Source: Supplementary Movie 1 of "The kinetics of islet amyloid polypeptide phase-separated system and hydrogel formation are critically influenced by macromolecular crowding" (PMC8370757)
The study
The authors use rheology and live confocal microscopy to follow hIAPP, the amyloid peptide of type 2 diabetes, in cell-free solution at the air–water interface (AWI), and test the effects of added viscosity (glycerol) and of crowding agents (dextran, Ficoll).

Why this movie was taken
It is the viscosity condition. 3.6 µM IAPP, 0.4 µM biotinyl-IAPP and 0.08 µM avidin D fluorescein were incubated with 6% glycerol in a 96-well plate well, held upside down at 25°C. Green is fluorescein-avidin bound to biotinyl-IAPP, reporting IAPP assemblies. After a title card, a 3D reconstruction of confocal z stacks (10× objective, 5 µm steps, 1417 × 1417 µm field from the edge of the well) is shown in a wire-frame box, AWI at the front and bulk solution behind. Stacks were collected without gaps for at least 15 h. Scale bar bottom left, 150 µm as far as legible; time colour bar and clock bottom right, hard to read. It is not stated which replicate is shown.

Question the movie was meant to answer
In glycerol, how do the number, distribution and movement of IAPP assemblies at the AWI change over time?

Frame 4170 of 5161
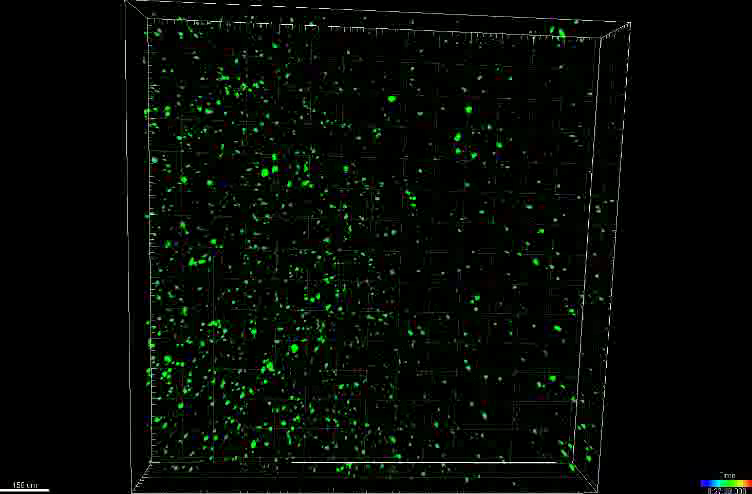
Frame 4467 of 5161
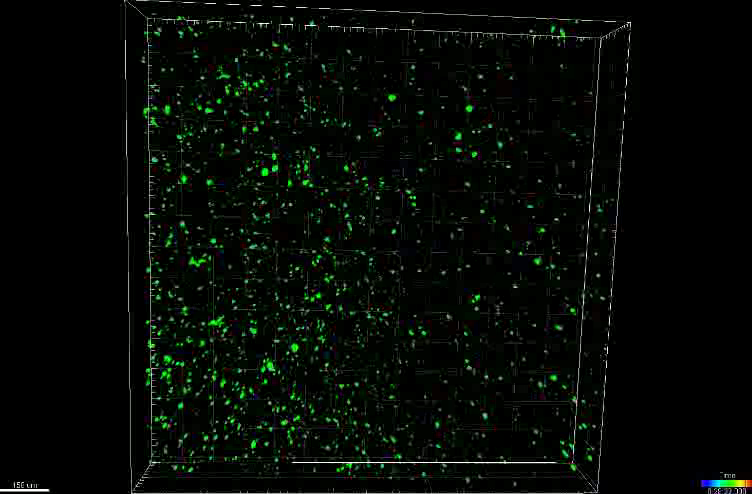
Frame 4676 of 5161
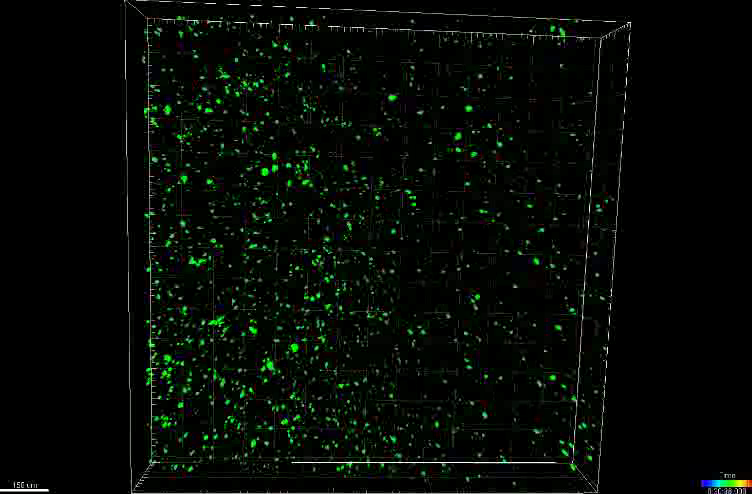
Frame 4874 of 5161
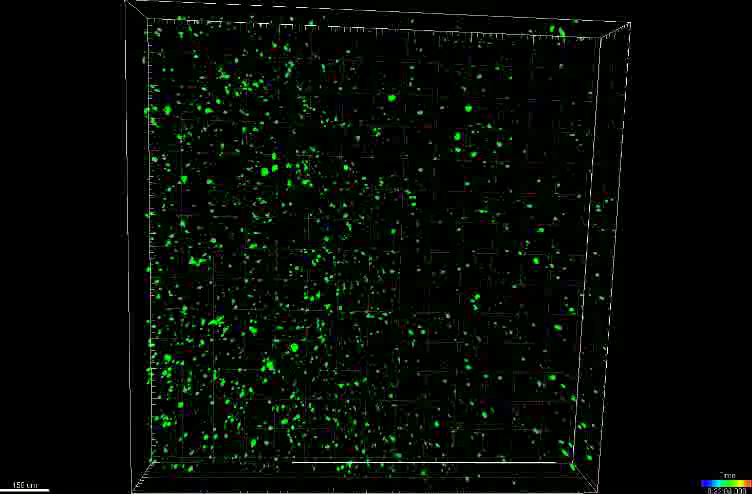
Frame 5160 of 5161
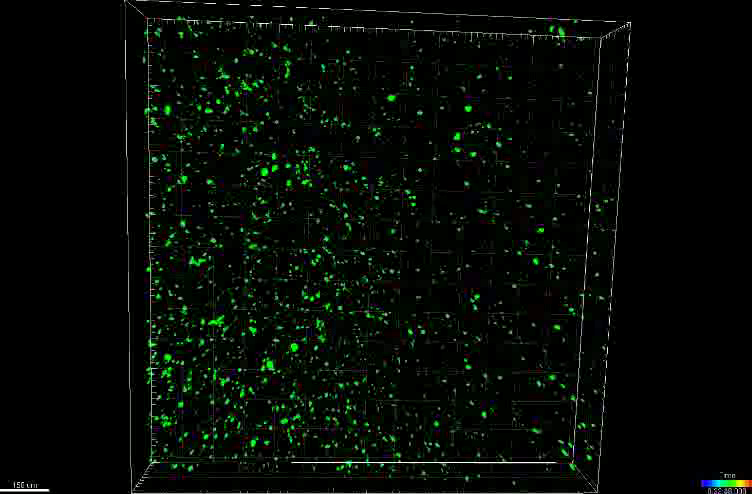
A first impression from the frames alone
A large assembly crosses more than 900 µm, slows, docks at one end and pivots. Seen and measured in the notes: successive nine-frame steps of about 400, 310, 140, 85 and under 20 µm, then an elongated body about 50 µm long stops beside a small focus, swings, and becomes straighter and more compact by the end. Assemblies along its path do not move. Inference: the body feels falling flow speed as it nears the layer, is tethered at one end, and behaves as a coherent, slowly relaxing object rather than a wetting droplet. It could have come from the bulk, the wall or a torn piece of film.

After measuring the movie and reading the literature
Late amyloid clump drifts in and stops
In one event near the end of one recording, a clump of diabetes-related amyloid about 40 micrometres long drifts nearly a millimetre past motionless neighbours, slows, stops beside a small clump that was already there, and slowly swings into line with its path.

What cannot be tested here comes first: the movie is a fixed projection, so depth, adhesion and flow at the stopping place are unknown, and time is uncalibrated. One test, whether other tracers slow too, went partly against the first reader.

The event itself is real, once. Late in the glycerol movie, when most assemblies on the crowded side stand still, a bright cluster crosses the field in steps of 125, 98, 47, 26 and 6 pixels per sampled frame, about 0.83-1.0 mm in all, while neighbours stay put to a fraction of a pixel. The first step is linked across missing frames, but large transients are rare and the course is smooth.

Two corrections follow. The final long shape is not one object: its lower lobe was there at least 200 frames earlier, and the newcomer, about 40 µm long, lies against it. Nor does the pair become more compact; it keeps 20-21 pixels while turning from about 75 to 2 degrees off vertical. Three key frames show that slow turn, so it is not a compression effect.

What slowed it? Late tracers on this side mostly travel up-screen (38 of 60, then 26 of 37 links), well above a shuffled null. They seem to slow toward the top, and in 7 of 9 other smooth triples the second step is shorter; 2 of 9 speed up, and particles leaving the field bias the comparison. Much of the braking may therefore be the shape of the circulation rather than contact with a layer. The last steps fall below even the local median, which fits capture. Fewer transients are detected just after the transit, so some weakening of flow is possible. The final axis matches the direction of travel, as a body held at its upstream end would show, but that cause is inferred.

How general is it? After frame 2500, 4 of the 7 largest lasting appearances have a free body just before them; 3 of 7 do not. Pivoting was tested in one. None of three dextran or Ficoll movies shows a comparable late arrival, but two are dim and each is one well, so no effect of glycerol can be claimed.

The paper reports accumulation, flow fields and immobilisation in gel. Its two glycerol microscopy figures, 2 and 6, show averages, maps and long bodies, not this event; the supplement text adds nothing on it. What remains is a single well-documented example of a known kind: delivery by flow followed by arrest. Raw depth stacks and true timing would settle the mechanism.

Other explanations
1. Lateral slowing of the circulation toward the upper edge: ~55% as main cause of the early braking. For: median upward step 50 px at y 30-110 versus 78, 98, 103, 100 px lower down (includes a few links of this body); with this event excluded, excess over the shuffled null peaks near 35-70 px for starts at y 60-130 and 73-130 px for starts below y 200; in 7 of 9 other smooth late triples on the crowded side the second step is shorter (overlapping links counted). Against: 2 of 9 triples speed up, one of them near the top (4645: 48 then 98 px); one tracer still makes a 77 px step to y 28 (3016-3034); field-edge truncation biases the upper bins. The last 26 and 6 px steps are below the local median. Compatible with docking.
2. Approach to a no-slip gelled layer in depth (first reader): ~35% as main cause, additive with 1. Untestable here; in-flight brightness shows no monotonic trend (7515, 6555, 2946, 6549, 4281).
3. Flow pulse ending: ~10%. Transients continue after 4888, but none or one per sampled frame is detected from 4852 to 4933, against up to four during the transit, so a partial weakening is not excluded.
4. False linking: ~10% for 4816-4825, <5% for 4834-4861. Large transients are rare.
5. Compression artefact: <3%; the body survives refreshes at 4888, 4987, 5086.
6. Wetting or coalescing droplet: ~5%; no rounding or spreading, but resolution is poor.
7. Elastic relaxation of the body: ~15%; cannot be separated from passive rotation by flow.

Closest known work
Nearest opened: PMC8370757 (source, passages). Same: mobile aggregates accumulate, move in flow fields, become immobile; clusters fuse (onset ~16 min in glycerol). Left as new: one late large body followed from free motion to rest beside a prior focus, with alignment, n = 1. PMC4989184 (opened, passages): hIAPP gels in bulk and at the AWI as a fibrillar network, by rheology and EM; no live transport found in those passages. PMC9536018 (not opened, abstract): Marangoni flow gathers particles in evaporating water-glycerol droplets; different system. PMC6646390 (not opened, abstract): flow-driven fouling on pillars; different system. Ref. 29, the predecessor microscopy study, was not found by search, and the id tried from memory was not in the open collection, so it may already show such events.

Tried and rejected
More compact at the end: rejected, length constant. A single 50-65 µm body: rejected, ~40 µm arrival plus prior focus. Layer drift: rejected. Slowing unique to this body: not supported. Uniformly slow flow at the top: not supported either, 2 of 9 triples speed up. All late large appearances being transported arrivals: not supported, 3 of 7 lack a seen precursor. Link to (307,445) in 4807: left out as weak and off course. A check returned nothing and was rerun in lighter form; Movie 4 'arrivals' were mostly slowly moving bodies, and those at frame 177 of Movie 2 are a whole-picture change near the start.

